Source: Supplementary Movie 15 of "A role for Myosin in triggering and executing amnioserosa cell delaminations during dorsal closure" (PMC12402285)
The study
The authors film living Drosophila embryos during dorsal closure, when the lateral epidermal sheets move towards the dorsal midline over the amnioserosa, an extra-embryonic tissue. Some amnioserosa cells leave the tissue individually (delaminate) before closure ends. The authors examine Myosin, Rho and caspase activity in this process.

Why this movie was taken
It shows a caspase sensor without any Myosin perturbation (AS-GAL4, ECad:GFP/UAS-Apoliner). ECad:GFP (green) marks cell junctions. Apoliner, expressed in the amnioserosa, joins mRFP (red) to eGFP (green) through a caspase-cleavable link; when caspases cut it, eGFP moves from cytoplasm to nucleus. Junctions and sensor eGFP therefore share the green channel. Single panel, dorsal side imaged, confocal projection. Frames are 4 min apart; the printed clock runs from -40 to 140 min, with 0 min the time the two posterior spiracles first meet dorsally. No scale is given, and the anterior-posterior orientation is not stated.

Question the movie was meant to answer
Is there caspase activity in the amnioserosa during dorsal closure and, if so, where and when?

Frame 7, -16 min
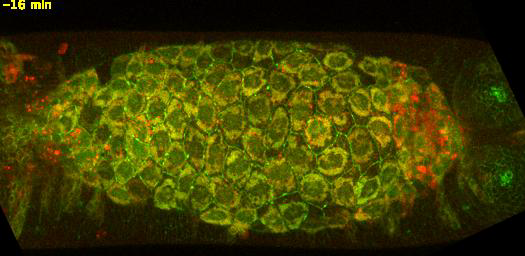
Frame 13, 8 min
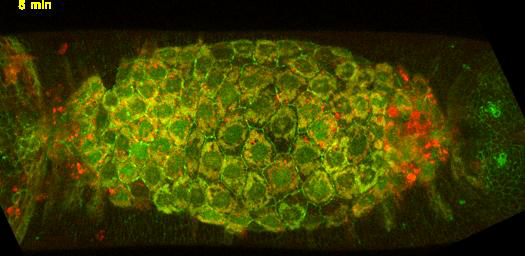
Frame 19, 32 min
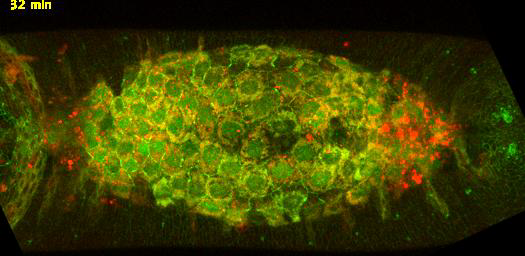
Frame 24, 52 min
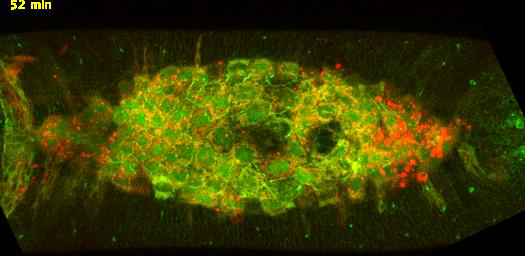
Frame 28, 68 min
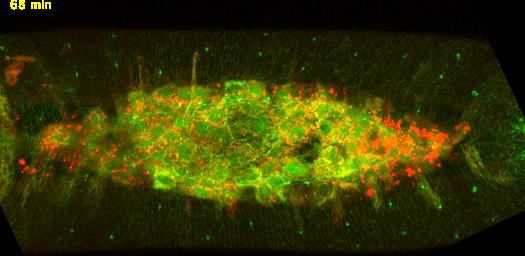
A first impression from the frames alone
The cells that vanish into dark patches are sensor-dim, while eGFP-rich neighbours remain. Seen: the central cell and the one before the posterior void are large and dim, and they fade (the central one from about 24-40 min, the posterior one from about 16 min) without first gaining a bright eGFP nucleus, whereas cells bordering the gaps become strongly eGFP-rich and stay. Inference: loss from view may not depend on detectable executioner activity, or the vanishing cells may sink or stretch mechanically; neighbours could even be activating caspases in response to the loss. A low-expressing or deeper cell would also look dim and hide a nuclear signal.

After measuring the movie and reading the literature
Dark patches probably do not mean lost cells
Two dark patches that open in the tissue covering one closing fly embryo look more like thin or sunken parts of cells that are still there than like cells removed without caspase activity, but the projected images cannot prove it.

The deciding tests cannot be run on this file: there are no z-sections or membrane marker, and junctions cannot be traced around the patches at their darkest. What follows concerns two patches in one embryo.

Amnioserosa cells are very flat. Most sensor lies around the nucleus, and the rest of the cell is a thin, dark apron. The first reader saw dark patches and thought sensor-dim cells had vanished without caspase activity, while neighbours lit up.

The patches are real. The central one appears beside a large dim cell near 0 min, peaks at 40 min among sampled frames and is undetected by 68 min; the posterior one opens near 28 min.

Vanishing is not shown for either dim cell (0 of 2). The central nucleus stands above the patch core in 9 of 9 measured frames from 24 to 60 min, although the last three may include overlying tissue. The posterior dim cell sits beside its patch for at least 28-40 min; afterwards it is unreadable.

The caspase evidence is mixed. In the reader's favour, the central cell gains no bright green nucleus; its nuclear/surround green even falls to the lowest of 71 nuclei at 48 min, while 3 of 3 hand-tracked neighbours rise. Against, its green/red ratio climbs from near the bottom of the tissue to the middle (above 34 of 70). I trust neither fully: the ratio rises because red falls, and the empty patch has a similar ratio. As a group, nuclei near the patches are no greener than distant ones, apart from one weak ratio difference at one frame. The greening fits the tissue-wide activation the authors report.

My best account, about 65%, is that the patches are thin or sunken parts of persisting cells in a maximum projection. Seen: both colours fall together but remain about twice epidermal background. By analogy only, in a Myosin-lowered embryo 3 of 3 nuclei picked in the dark zone remain visible over 16 min, and such cells are known to be extremely stretched. Movie 1 shows by eye an unbroken junction mesh in another embryo. A tear (15%) and caspase-negative delamination (7%) remain possible. Mechanism is untested.

The paper prints both patches at 40 min (Fig. 6A'') without comment in what I read. Fig. S7, its single-channel version, could not be displayed. What remains is a caution: a dark area in a projected cytoplasmic sensor is not evidence of a missing cell.

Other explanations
1) A local tear or wound that later closes: about 15%. For: very dark, transient, no traceable junctions. Against: signal above epidermal background, nucleus at the rim, similar patches in Movie 17.
2) Low sensor expression or greater depth alone: about 10%; it surely contributes, since the central cell is dim from frame 3.
3) Delamination without detectable caspase activity: about 7%. For: no bright green nucleus, nuclear/ring green falls to the lowest of the sample at frame 23. Against: the patch grows instead of constricting to a rosette or a new junction, and the paper sees GC3Ai in delaminating cells (20 cells, 5 embryos).
4) Caspase activation in neighbours caused by the loss: about 3%. For: 3 of 3 hand-tracked neighbours gain nuclear/ring green; G/R higher near at one frame. Against: near and far nuclei do not differ in green or nuclear/ring.

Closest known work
Nearest, PMC12402285 (source; passages read): same movie; late sensor activation in central cells, activation uncoupled from delamination. Differs: patches printed, not discussed. 
PMC3997421 (passages read): lowered Myosin makes amnioserosa cells more fluid-like, probably more compliant, and extremely elongated, stretched by the epidermis. Same idea of stretched cells; no caspase sensor or dark patches in what I read. 
PMC10775355 (passages read): about 10% of cells ingress, otherwise no neighbour exchange; no caspase sensor in what I read. 
PMC10108703 (passages read): EGFR mutants lose amnioserosa continuity and extrude non-apoptotic cells; a mutant with real disintegration. 
PMC9233712 (abstract only): caspase-dependent extrusion in pupal notum. 
Left as new: only a caution about reading these two patches; no biology.

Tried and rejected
Neighbour activation, tested by near/far comparison of nuclear green and G/R (4 frames) and nuclear/ring green (6 frames): one uncorrected p of 0.037. The automatic detector picks nuclei by G/R contrast, so it favours sensor-active nuclei and ranks are approximate. G/R as a decisive caspase measure: rejected, since the empty patch also reads about 1.5. Posterior dim cell: G/R 1.35 at frame 15, 1.06 at 16; not read as biology because red rises there and tissue overlaps it, so its caspase state is unknown. Saturation (at most 0.09% of pixels) and repeated or spliced frames (differences 7.4-12.2, no jump) do not explain the patches. A quantitative search for holes in Movie 1 was not done; that negative is by eye. File numbers run one ahead: MOESM17, 18, 19 are Movies 16, 17, 18, matched to Fig. 6 by marker and look.

